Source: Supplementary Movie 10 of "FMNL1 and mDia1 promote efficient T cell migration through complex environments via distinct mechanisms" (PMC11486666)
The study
The authors compare mouse T cells lacking one of two actin-polymerizing formins, FMNL1 or mDia1, with wild-type (WT) T cells, in lymph nodes, on flat surfaces and in 3D collagen, with and without cytoskeletal drugs.

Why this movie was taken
It is the vehicle (DMSO) control for an experiment with nocodazole, which destabilizes microtubules. Ex vivo activated T cells were dye-labelled, mixed and embedded in one 2.0 mg/mL (high-density) collagen gel with 100 ng/mL CXCL10. Single panel: WT red, FMNL1 knockout green, mDia1 knockout cyan. The colours are whole-cell dyes (CFSE, CTV or CTFR) marking genotype, not formin proteins; the collagen is not labelled. Time-lapse confocal, probably shown as maximum Z-projections; stacks about every 30 s, clock 0:00 to 25:10 (min:s). Lines show each tracked cell's path over the prior 10 min. Scale bar 50 µm.

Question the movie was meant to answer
How do T cells of the three genotypes move in dense collagen without the drug?

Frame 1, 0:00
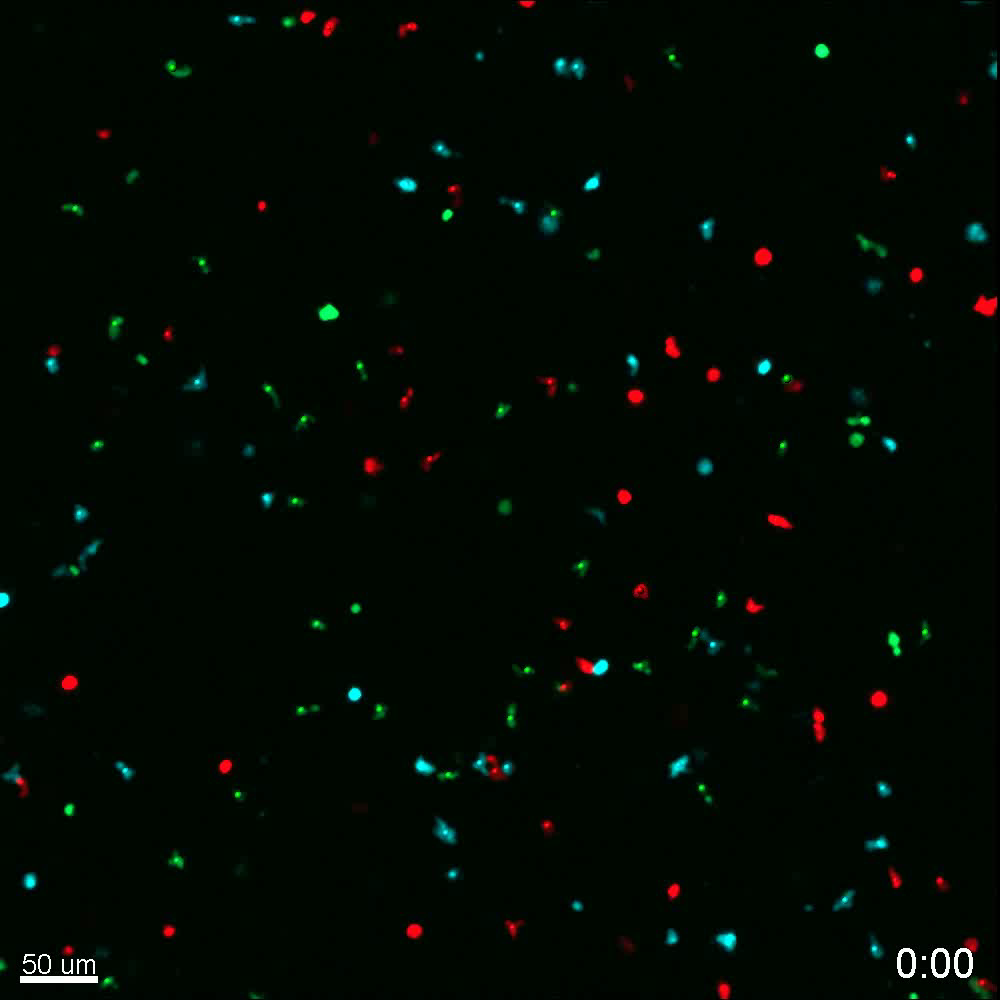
Activated T cells of three genotypes share one dense collagen gel, so every cell meets the same matrix and the same CXCL10, a chemokine that signals through CXCR3 and promotes polarity and motility. In 3D matrices, T cells generally crawl by amoeboid migration: actin polymerization extends the front, actomyosin contraction squeezes the rear, and the stiff nucleus must deform through narrow pores. FMNL1 and mDia1 both build linear actin filaments. In other work FMNL1 helps push the nucleus through tight gaps, while mDia1 also engages microtubules. Removing each formin tests what it adds to this machinery. Because DMSO leaves microtubules intact, this movie gives the baseline for nocodazole, which typically releases GEF-H1 and raises RhoA-driven contractility.

At the start, the population is already heterogeneous. Many cells of all three genotypes are elongated, bent or branched, with narrow extensions or constricted bodies, consistent with polarized cells probing or threading through pores. Others, including several WT cells, are round and probably unpolarized, resting or dying. Many cells carry a compact bright spot, perhaps dye concentrated in an internal compartment; it does not report formin or actin. Losing either formin clearly does not abolish shape change, but with no tracks yet, shape alone cannot reveal speed or persistence.

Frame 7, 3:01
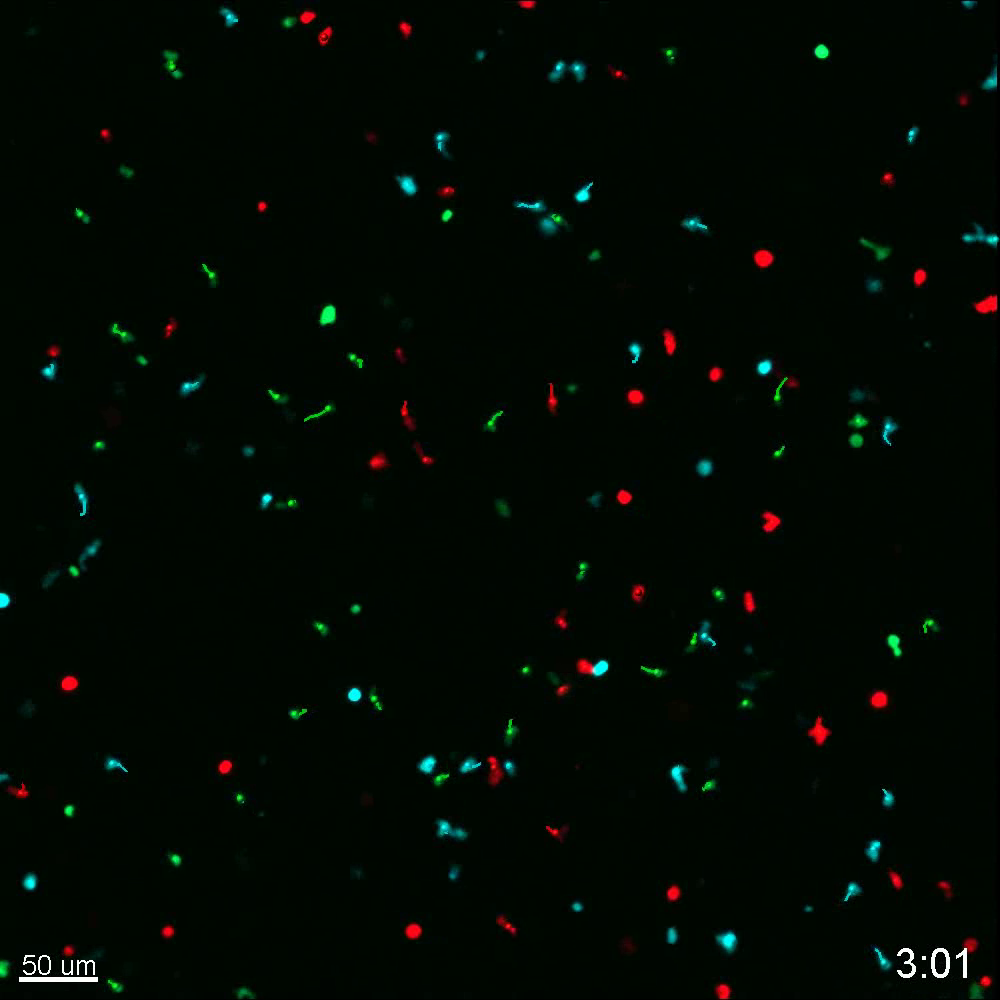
All three genotypes now contain cells that crawl through the dense gel, so neither formin is strictly needed for 3D motility here. The new tracks show one FMNL1-knockout cell advancing roughly 15–17 µm in 3 min, while WT and mDia1-knockout cells elsewhere cover about 10–13 µm. These are selected fast cells, so they cannot rank the genotypes.

In several movers, including a WT cell left of centre, the bright spot sits at the end of the track with the body stretched ahead. This arrangement is clearer in WT cells; in mDia1-knockout movers the body lies ahead of the spot about as often as behind it. The spot could be organelles near the centrosome, but the dye does not identify them, and whether centrosome and organelles follow or precede the nucleus can change with pore size: in other leukocytes in very dense environments, the nucleus sits behind them (PMC12307229).

Shape change and travel are separable. One bright WT cell goes from elongated to forked and another from two-lobed to cross-shaped, yet each shifts only about 5 µm, perhaps because competing protrusions probe different pores before one front dominates. Round cells, many of them WT, barely move, suggesting they are unpolarized or nonviable.

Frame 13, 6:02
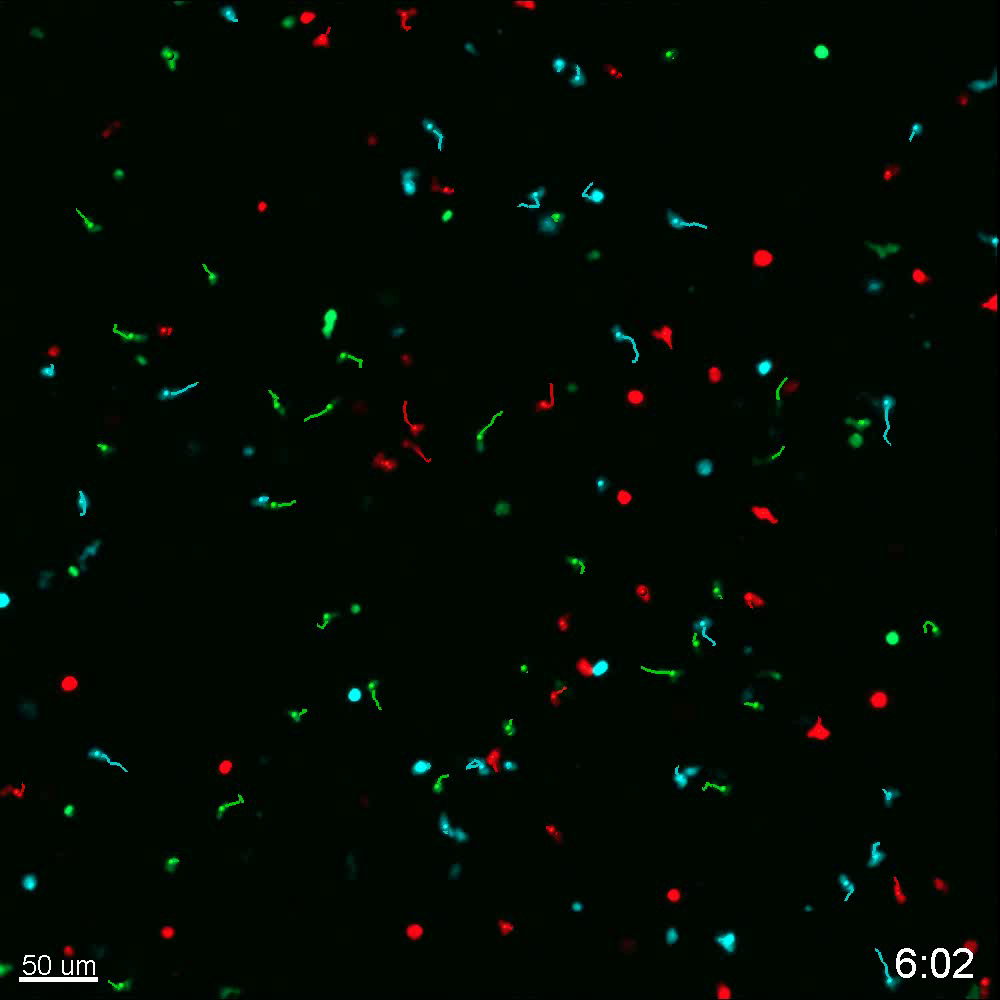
The moving cells now alternate between advancing, turning and pausing. Selected mDia1-knockout and FMNL1-knockout movers have covered roughly 20–25 µm in six minutes, and a WT mover almost 20 µm, still too few to rank the genotypes. Persistence varies within each genotype: the fast FMNL1-knockout cell from the last note has stalled, one mDia1-knockout cell keeps nearly straight while another bends its path sharply, and a WT cell also turns. Pore geometry or a switch of leading protrusion could explain this, but the collagen is unseen.

Two neighbouring WT cells left of centre advance in the direction their bodies had been stretched, supporting the idea that the bright spot trails the leading part. The forked WT cell resolves into one elongated axis by about 5:00 but shifts only slightly, so choosing a front has not yet become sustained travel. A bilobed FMNL1-knockout cell rounds up while a compact one becomes two-lobed, so roundness alone need not mean death, though many WT spheres remain inert.

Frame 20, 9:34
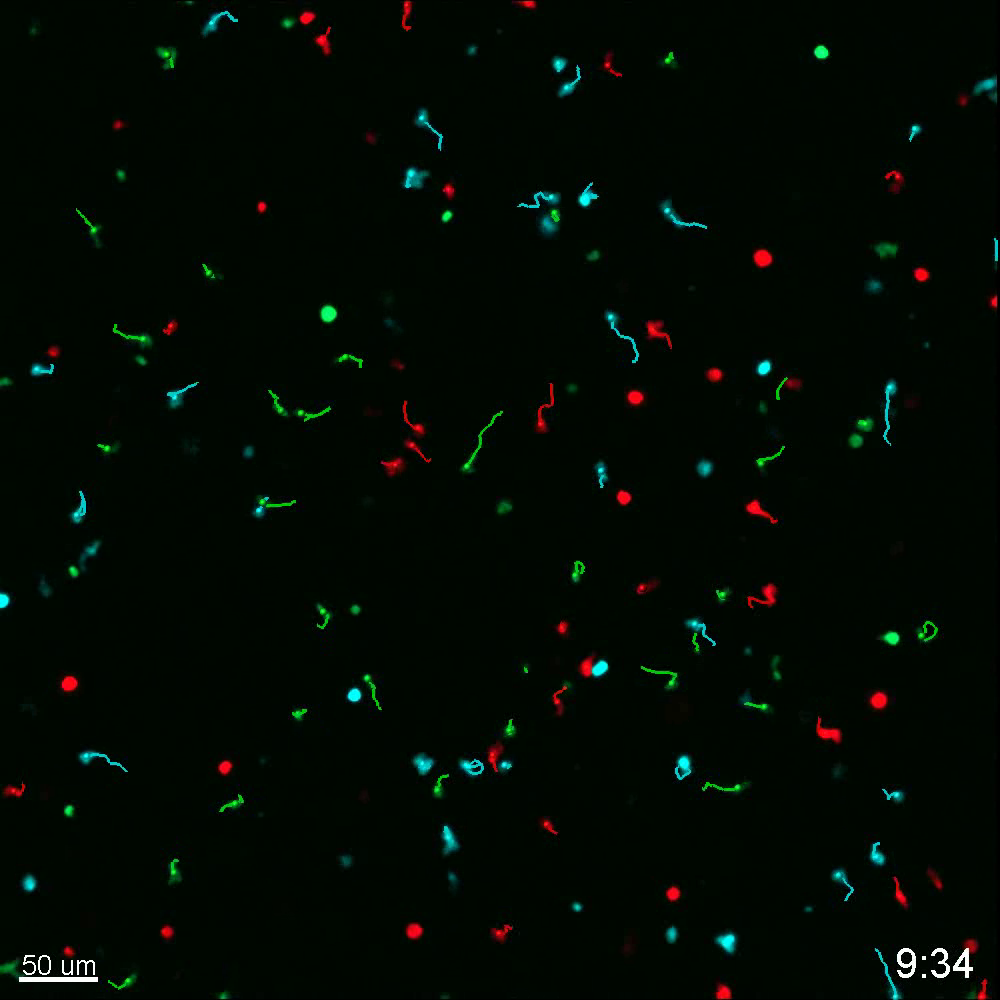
The cells now separate more clearly into those that keep going and those that stay active without gaining ground. A second fast FMNL1-knockout cell, near the centre, crawls on until about 8:33, reaching roughly 42 µm net displacement, then pauses; the one that stalled earlier has not resumed. Two mDia1-knockout movers reach about 32–36 µm, and a WT mover about 28 µm. Sustained invasion of dense collagen therefore occurs without either formin, though these picked examples still cannot rank the genotypes.

A WT cell near the right edge shows how a turn is made. Its body forks at about 8:03, one arm continuing ahead and the other pointing backward; by 9:03 the backward arm remains, and the bright spot then starts to follow it round. Some knockout cells of both kinds circle within roughly a cell length, and one looping mDia1-knockout cell goes from spread, lobed arms to a compact body, so protrusions are probably retracted and re-formed around obstructing fibres there too.

Among the bright branched WT cells on the right, one advances about 11 µm while its neighbours shift about 5 µm. The bright two-lobed FMNL1-knockout cell retracts into a sphere by about 7:33, pushes out one brief bump at 8:03 and then stays round, consistent with lost polarity, contraction or early death.

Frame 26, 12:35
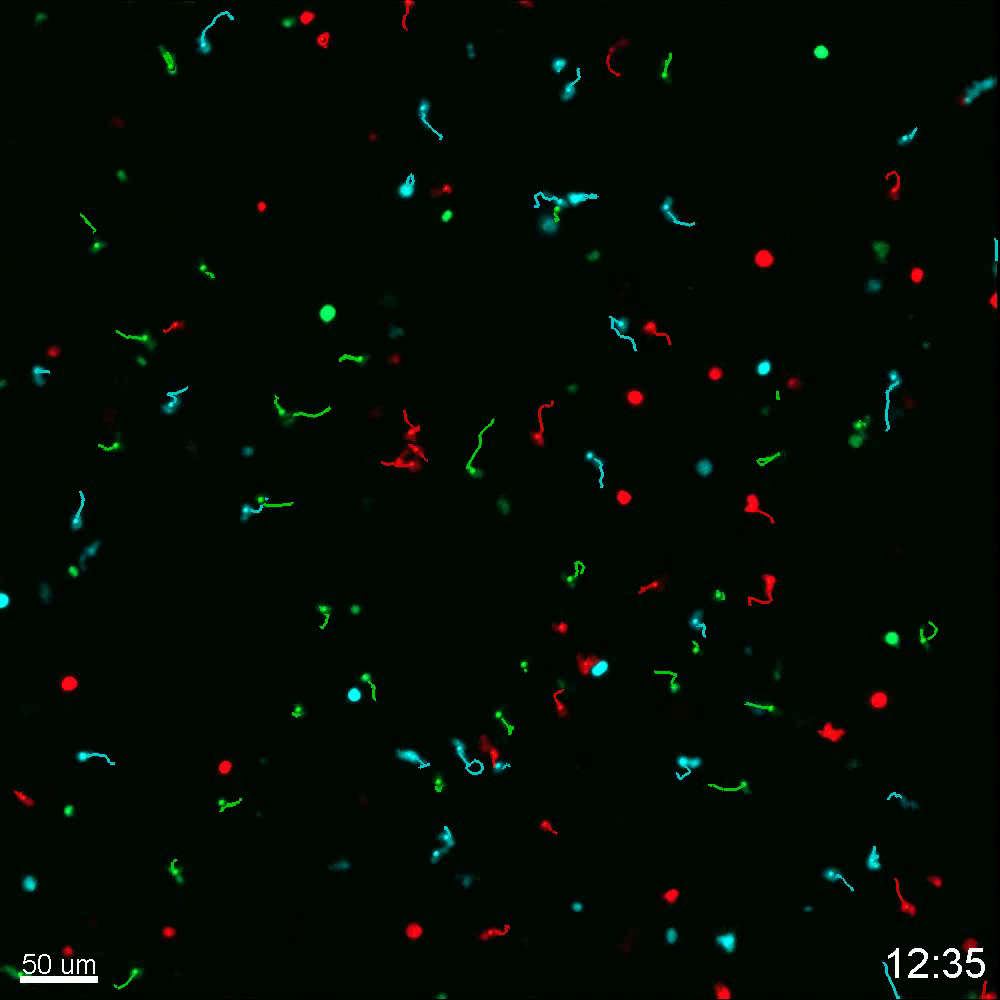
Several cells that had been probing or circling now commit to one direction, so reorientation can be a prelude to travel. Below the centre, one mDia1-knockout cell leaves its loop with a drawn-out body and its neighbour changes from lobed to elongated; each shifts roughly 12–15 µm. Near the centre, another mDia1-knockout cell briefly broadens at its front, then advances about 12 µm, probably after one of several competing protrusions wins. Polarity can thus be rebuilt without mDia1.

Commitment remains reversible. An FMNL1-knockout cell right of centre doubles back almost along its own path, perhaps because the pore ahead was too tight or a channel it had opened offered less resistance. The earlier fast FMNL1-knockout cell stays paused; its shorter track only reflects the 10-min window.

Left of centre, a large lobed WT body opens into two between 10:04 and 11:34. One part keeps its bright spot and holds a thin process out toward a WT neighbour, while the other gains its own spot, so four WT bodies now lie close together. These were probably two cells overlapping in depth; division is less likely because the body did not round up first. Bright WT cells on the right keep changing shape but shift only about 5 µm or less, and round cells of all three genotypes remain inert, so they are probably nonviable or unpolarized.

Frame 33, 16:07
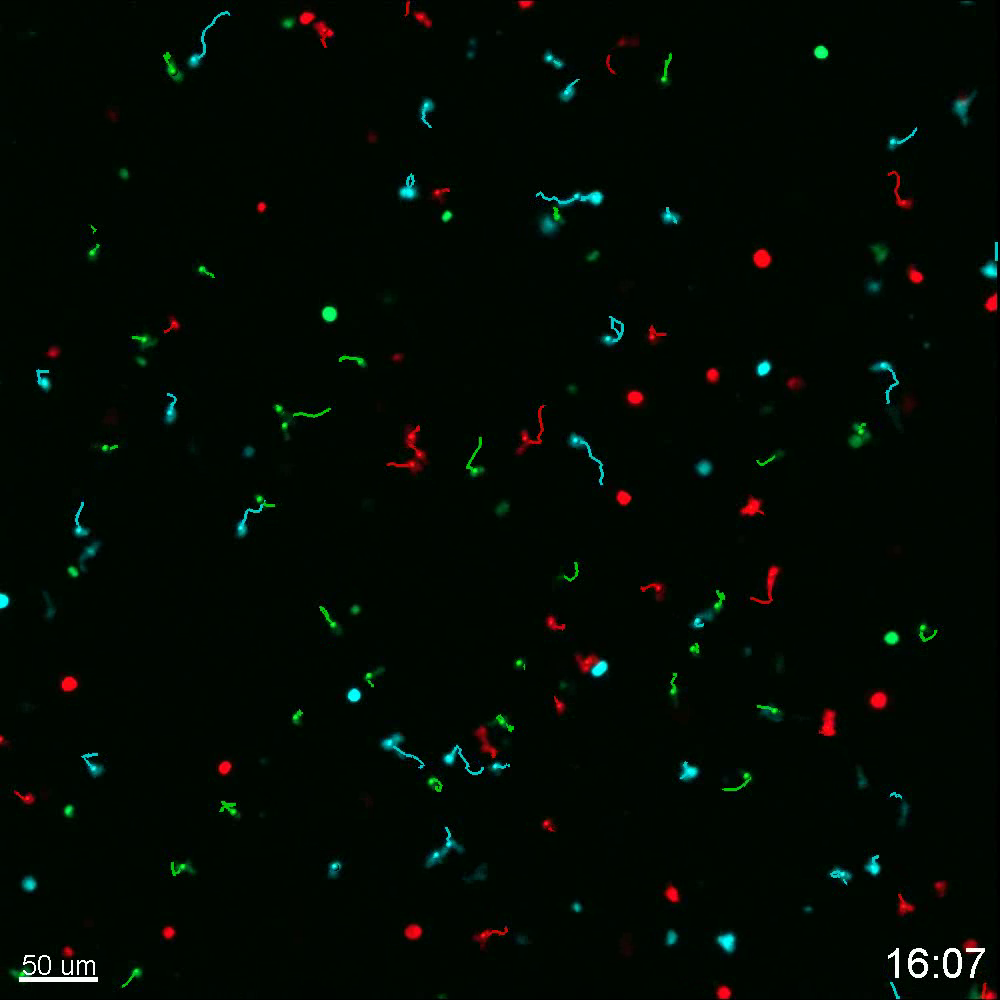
Persistence now belongs to a few cells, while most others turn, double back or probe in place. The mDia1-knockout cell near the centre extends its earlier commitment, adding about 14 µm for roughly 33 µm net over ten minutes. One of the two cells below the centre continues about 12 µm, but its formerly looping neighbour folds back sharply. Without mDia1, then, cells can hold a front or abandon it.

Reversal also occurs in other cells: an mDia1-knockout cell near the left edge and an FMNL1-knockout cell left of centre each retreat roughly 10–13 µm. Probably a blocked front loses to a protrusion in an easier pore.

In the WT cluster left of centre, the cell that had held a thin process toward its neighbours for more than three minutes shifts its bright spot about 7 µm along it between 13:35 and 14:06. The process thus led and bulky contents followed abruptly, perhaps once rear contraction forced them past a constriction. The central WT mover branches and turns almost at a right angle, whereas bright WT cells on the right reshape between lobed, star-like and block-like forms and shift about 6 µm or less.

The once-fast FMNL1-knockout cell remains paused, and many other FMNL1-knockout cells barely advance. Difficulty moving the nucleus through tight pores could contribute, but nuclei are unlabelled and many WT cells stall too.

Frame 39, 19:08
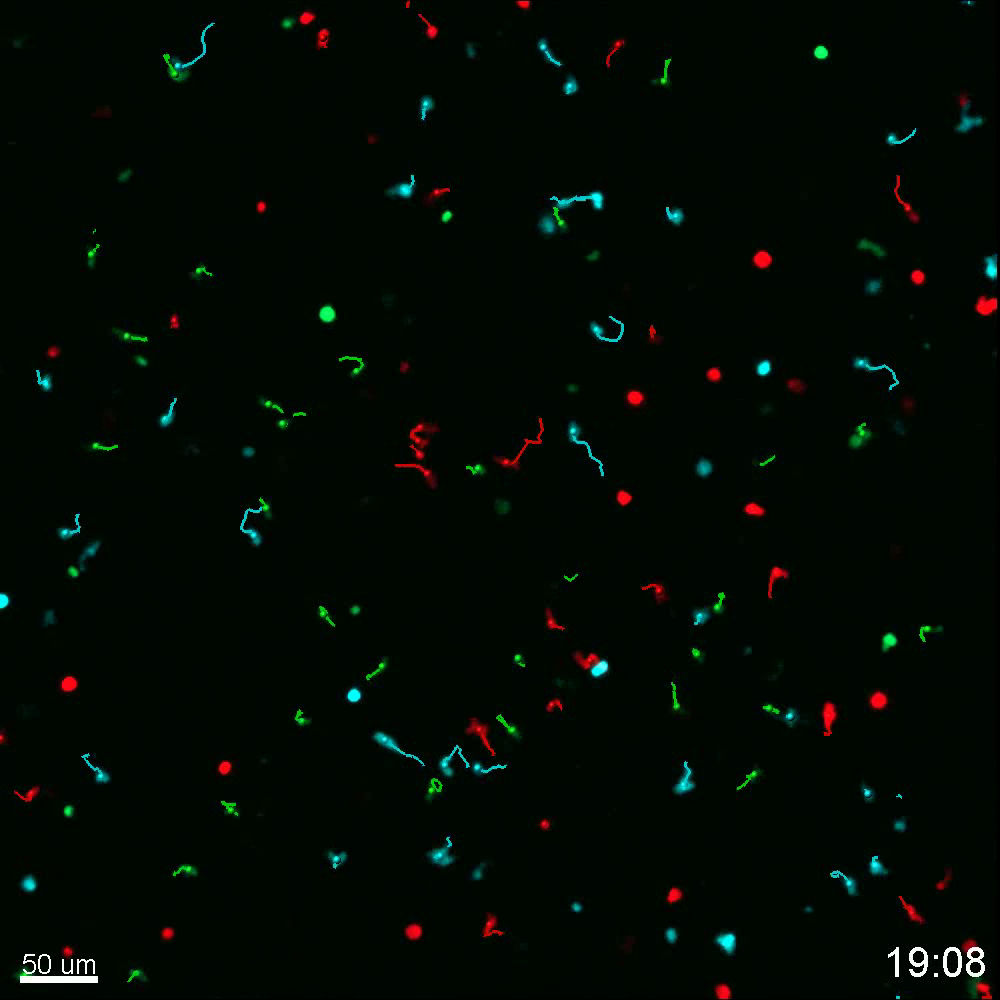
Commitment keeps passing from cell to cell, so movement in this gel looks like intermittent bouts rather than a fixed property of a genotype. The central WT mover that branched at its sharp turn now holds one direction and gains roughly 18–20 µm, as if one of its protrusions won. An mDia1-knockout cell on the right adds about 14 µm, while another, above the centre, moves about 10 µm but keeps curling round, and the persistent central mDia1-knockout cell slows to about 6 µm.

Several FMNL1-knockout cells advance or reverse by about 10 µm, showing that slow progress is not complete arrest. The once-fast one has stayed put for about ten minutes, perhaps because its front collapsed or its pore is too tight.

The WT cluster loosens. The two uppermost bodies, which had overlapped in projection, come apart, and the lowest cell first sends a long process away and then shifts its spot about 10 µm after it, so any contact was not a firm bond. A bright WT cell on the right goes from star-like to crescent to compact with almost no net movement. It had crept about 20 µm earlier, so it can gain traction and has probably met resistance or lost a dominant front.

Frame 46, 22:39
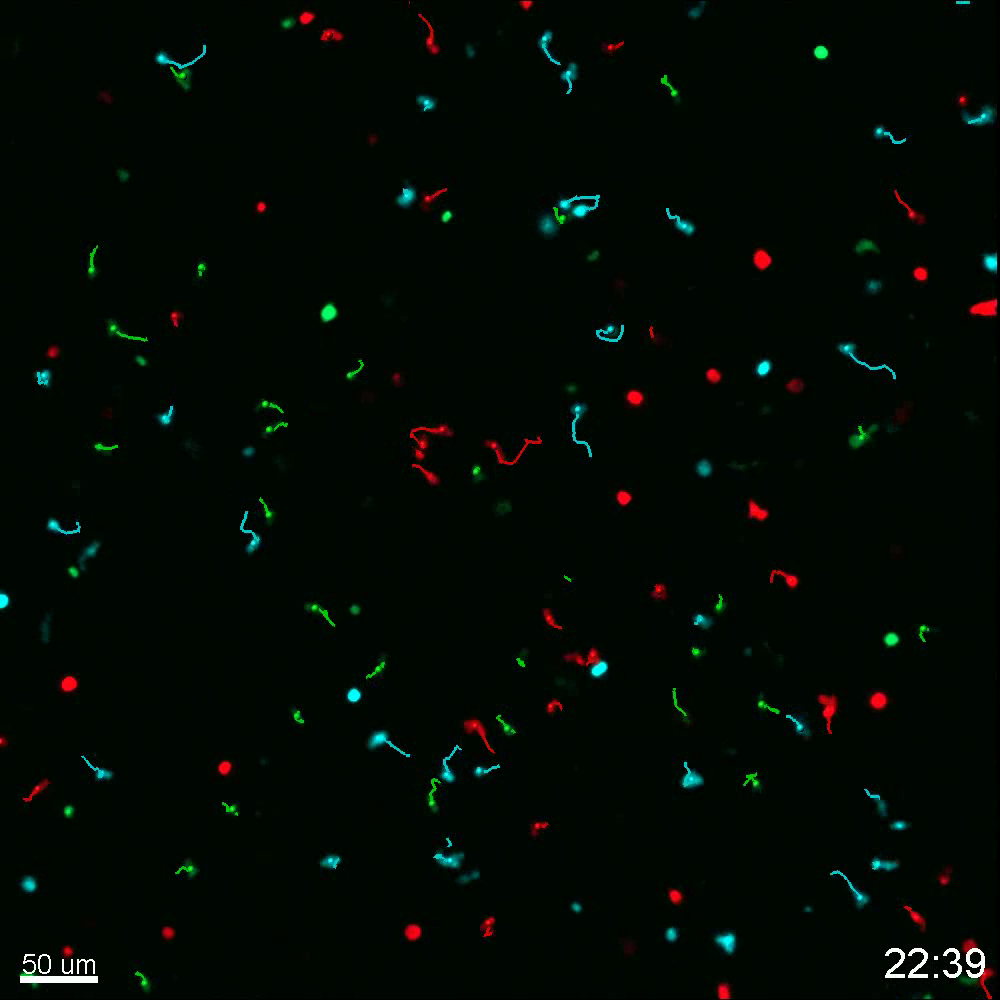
The central WT mover shows a turn that runs from front to back: new protrusions come first and the rest of the cell follows the winner. It pauses after its straight run and by about 21:09 extends two opposed processes; one lengthens at a sharp angle to the old path, and the bright spot shifts roughly 10 µm into it between 22:09 and 22:39. Rear contraction probably drove bulky contents past a constriction into the extended front, although internal contents swinging as the body turned could add to that jump.

The uppermost of the clustered WT cells moves away about 14 µm, confirming that these cells were not stably attached. The central mDia1-knockout cell resumes, gaining about 14 µm, so its slowdown was a pause. Another on the right adds about 13 µm, whereas two above the centre curl or double back. Several FMNL1-knockout cells still make steps near 10 µm, some reversing.

A bright WT cell on the right becomes lobed with little travel. A round WT cell near the bottom elongates and puts out a short extension at 20:08–21:09, then draws it back into a compact body by 22:09. It is therefore still active, whereas most other round cells, WT and knockout, remain inert.

